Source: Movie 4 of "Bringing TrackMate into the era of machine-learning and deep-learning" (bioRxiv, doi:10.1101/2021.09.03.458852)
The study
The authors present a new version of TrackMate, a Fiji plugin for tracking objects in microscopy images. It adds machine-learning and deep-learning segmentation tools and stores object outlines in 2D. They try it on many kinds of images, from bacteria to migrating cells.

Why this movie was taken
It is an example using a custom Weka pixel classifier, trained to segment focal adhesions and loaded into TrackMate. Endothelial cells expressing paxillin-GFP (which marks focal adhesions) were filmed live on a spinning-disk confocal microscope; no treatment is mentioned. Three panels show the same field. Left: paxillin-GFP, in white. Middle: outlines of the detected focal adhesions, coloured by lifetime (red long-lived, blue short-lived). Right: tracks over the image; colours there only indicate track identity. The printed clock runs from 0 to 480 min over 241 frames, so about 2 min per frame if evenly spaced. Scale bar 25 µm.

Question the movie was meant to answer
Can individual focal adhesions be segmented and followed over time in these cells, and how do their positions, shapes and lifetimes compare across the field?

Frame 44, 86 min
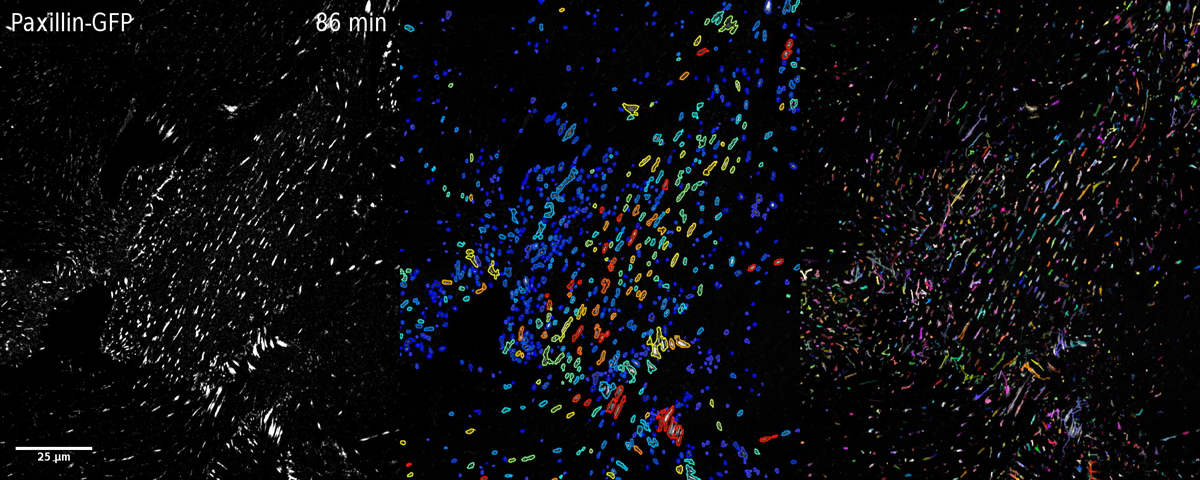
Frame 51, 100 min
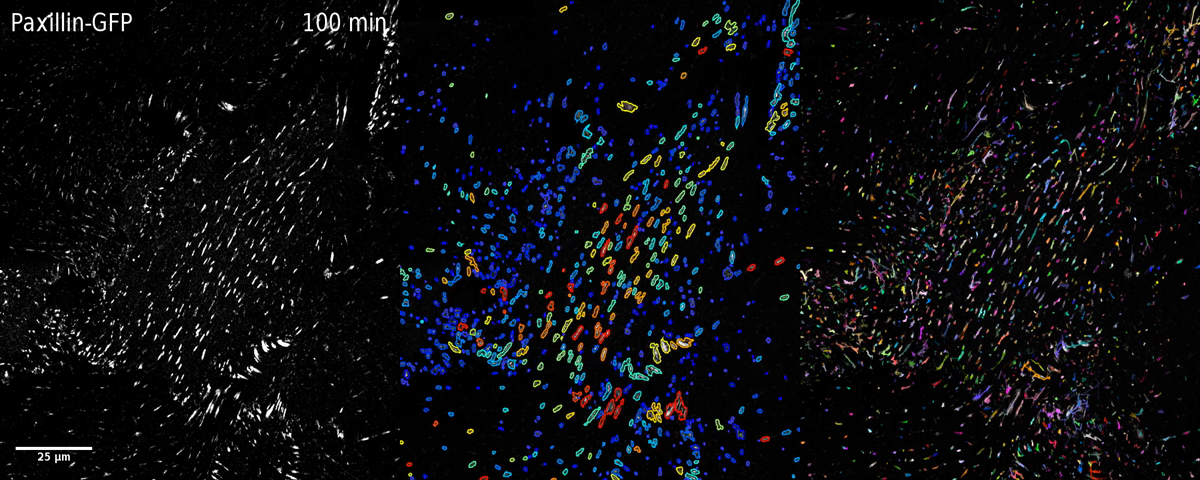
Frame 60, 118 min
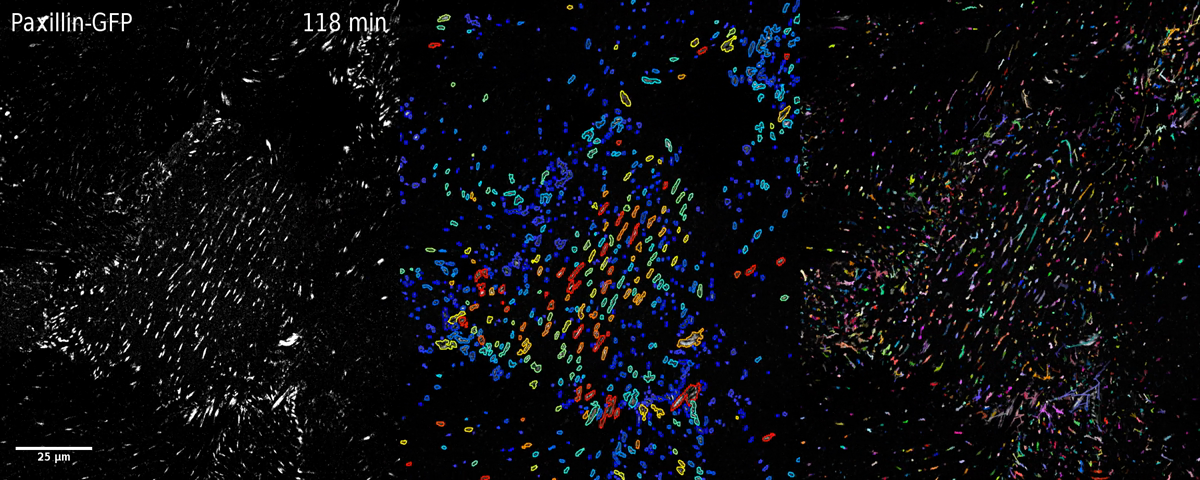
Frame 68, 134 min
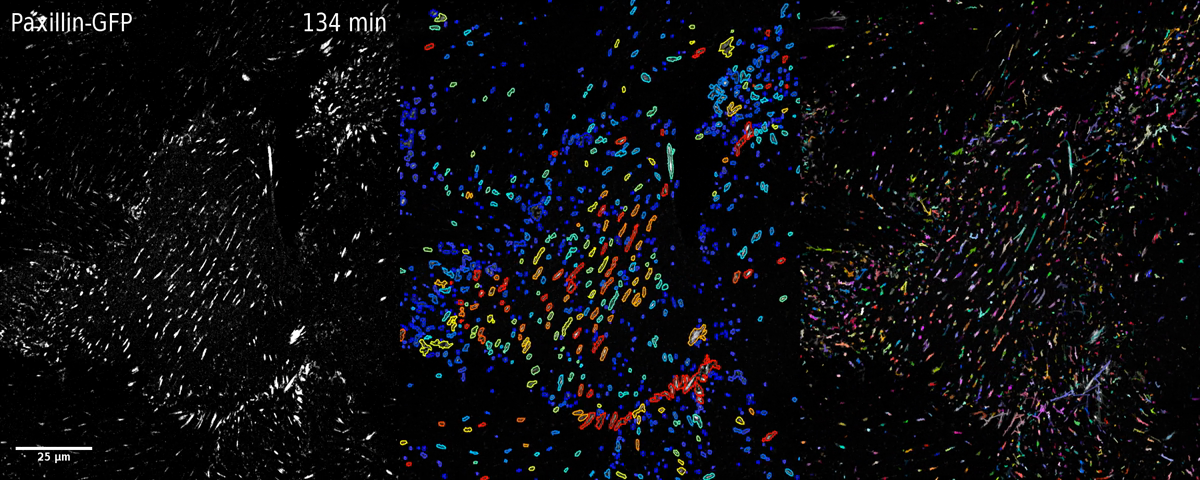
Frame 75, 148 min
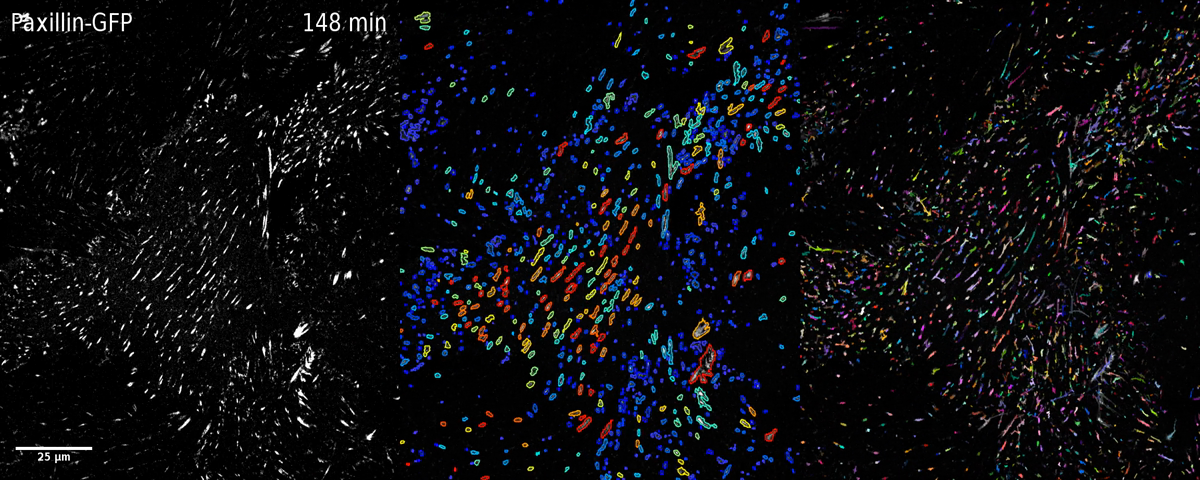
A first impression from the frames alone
A rear recoil is followed within about 12 min by responses on three sides. Seen: paired rear plaques slide slowly and are lost by 112 min as the margin jumps inward by about 25 µm. The top-right neighbour begins a burst of short-lived contacts at about 112 min. The advancing cell's far flank flares at about 116 min, and its corner plaque grows abruptly at 120-124 min. Known: rear release can free membrane and lower tension, promoting protrusion elsewhere in the same cell. Inference: one mechanical release may have set off new protrusion in the cell, load transfer to one anchor, and a response in a neighbour. The order fits, but this is one event in one field and causation is untested.

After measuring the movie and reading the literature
Cell tail retracts slowly; three-sided response not shown
In one event, an endothelial cell drew its tail in over about 24 minutes and a neighbour spread into the space, but the cell's far side and the neighbour had both flared before the tail let go, so the movie does not show one release setting off responses on three sides.

This is one event in one field, and cause cannot be tested in it: nothing was cut, and tension, actin and cell borders were not labelled. The first reader saw an endothelial cell lose its tail, then a flank flare, corner-plaque growth and a neighbour's burst within about 12 minutes. The pieces are there; the single-trigger chain is not supported.

The tail withdraws progressively. Its tip thins from about 80-84 min. Two elongated paxillin plaques form by 98 min, slide inward and fade by 108-110 min. The gap's trailing edge moves from 9 to about 54 µm between 94 and 118 min, without a 25 µm jump. Lengths may be about 12% too long because the panels appear stretched.

The flank does flare at 116 min: new bright pixels reach 286 against a mean of 117, at every threshold tried. A comparable flare at 74-80 min, peaking at 256, began before the tip thinned. So 1 of this flank's 2 clear flares had no preceding release of this tail. Two results go against my reading: only 8% of windows match the size of the 116-min rise, and the raw count of 35 in 106 windows with a spike overstates pulsing, since some spikes in the fixed box, and part of the early flare, belong to other structures.

The neighbour's births peaked at 92-94 min, rose from 108 min and peaked at 122 min. Its cluster appears as the plaques fade, and it crosses the gap by about 148 min. Local gap filling is the simplest reading, but the earlier burst leaves the trigger open.

The corner plaque did not grow abruptly. Two adhesions joined at 122-124 min, then intensity rose steadily to 148 min. Load on it is inferred.

Across 51 aligned tile-level openings, which are not independent, new contacts did not rise 30-100 µm away. The rise at 10-30 µm (p=0.045, one of three rings) is weak. This test could miss a small focal response.

The paper uses the movie only to demonstrate tracking; Fig. S5 shows four stills, and the manual's tutorial shows a different cell. PMC4320108 already describes endothelial retraction gaps filled by lamellipodia; PMC4900667 gives long-range inhibition by membrane tension. The original imaging paper could not be opened.

Conclusion: gradual tail withdrawal, gap filling and repeated edge pulsing, about 75% likely. Onset before the loss of the tail plaques meets the first reader's own refutation criterion in part: the flank before thinning, the neighbour before plaque loss.

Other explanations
1. One release lowers tension and triggers the far flank and the corner anchor. For: order (plaque loss 108-110, flank 116, plaque growth from 122 min); 8% rarity of the flank rise. Against: earlier comparable flank flare, slow retraction, no rise at 30-60 µm (post-pre -0.053, null -0.021, p for a rise 0.965) or 60-100 µm (-0.048, null -0.015, p 0.965). That pooled test would miss a response limited to one small flank. About 12%.
2. The neighbour responds to the opened gap (compatible with the best explanation). For: its cluster appears as the plaques fade; near rise at 10-30 µm, 0.067 against null -0.025 (sd 0.047), p=0.045, one of three rings, dependent events, would not survive correction. Against: its burst at 92-94 min, when withdrawal was only starting. About 50%; untested.
3. Reverse order: flank advance at 74-90 min pulls the tail off. For: it precedes most retraction. Against: no force data, and this rests on one event. About 15-20%, overlapping with the best explanation.
4. Drift, focus or flash: against, a check and flat control boxes in a check. Under 3%.

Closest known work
Nearest, passages opened: PMC4320108, HUVEC with GFP-actin. After thrombin, sudden recoil of cortical fibres with retraction of cells, and 'shortly after, lamellipodia filled the space between cells until the gap was closed'; local lamellipodia also at baseline. Same: retraction opens a gap that lamellipodia fill. Differs: thrombin, actin label, no adhesions, no far-side response. What is left as new: only the untested far-flank and corner link, in one event.
PMC4900667, passages opened: in neutrophils membrane tension is a long-range inhibitor of protrusion, and lowering it activates actin assembly. Same: the proposed mechanism. Differs: cell type, measured tension, no tail release in a layer.
Search abstracts only: PMC5738342, PMC7815704, PMC6119192, intermittent or oscillating endothelial junctional lamellipodia; PMC4398973, intercellular forces coordinating actin in colliding haemocytes.
Older work on tail detachment followed by fibroblast spreading is recalled from memory; one search did not find it, so it is only a lead.

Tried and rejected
A 25 µm jump: rejected. Abrupt corner-plaque growth: rejected, a merger then steady growth. Field-wide burst at 112-124 min: rejected. Far response around aligned gap openings: none, but gap detection uses background-subtracted images, openings cluster in the first 70 frames and focal responses are diluted. The birth measure itself sees the visible flank flares at 78 and 116 min, at four thresholds. My first estimate that 39% of windows hold a flank spike was replaced by a direct count (33%) and weakened by checking the frames. A first script failed on a missing module.

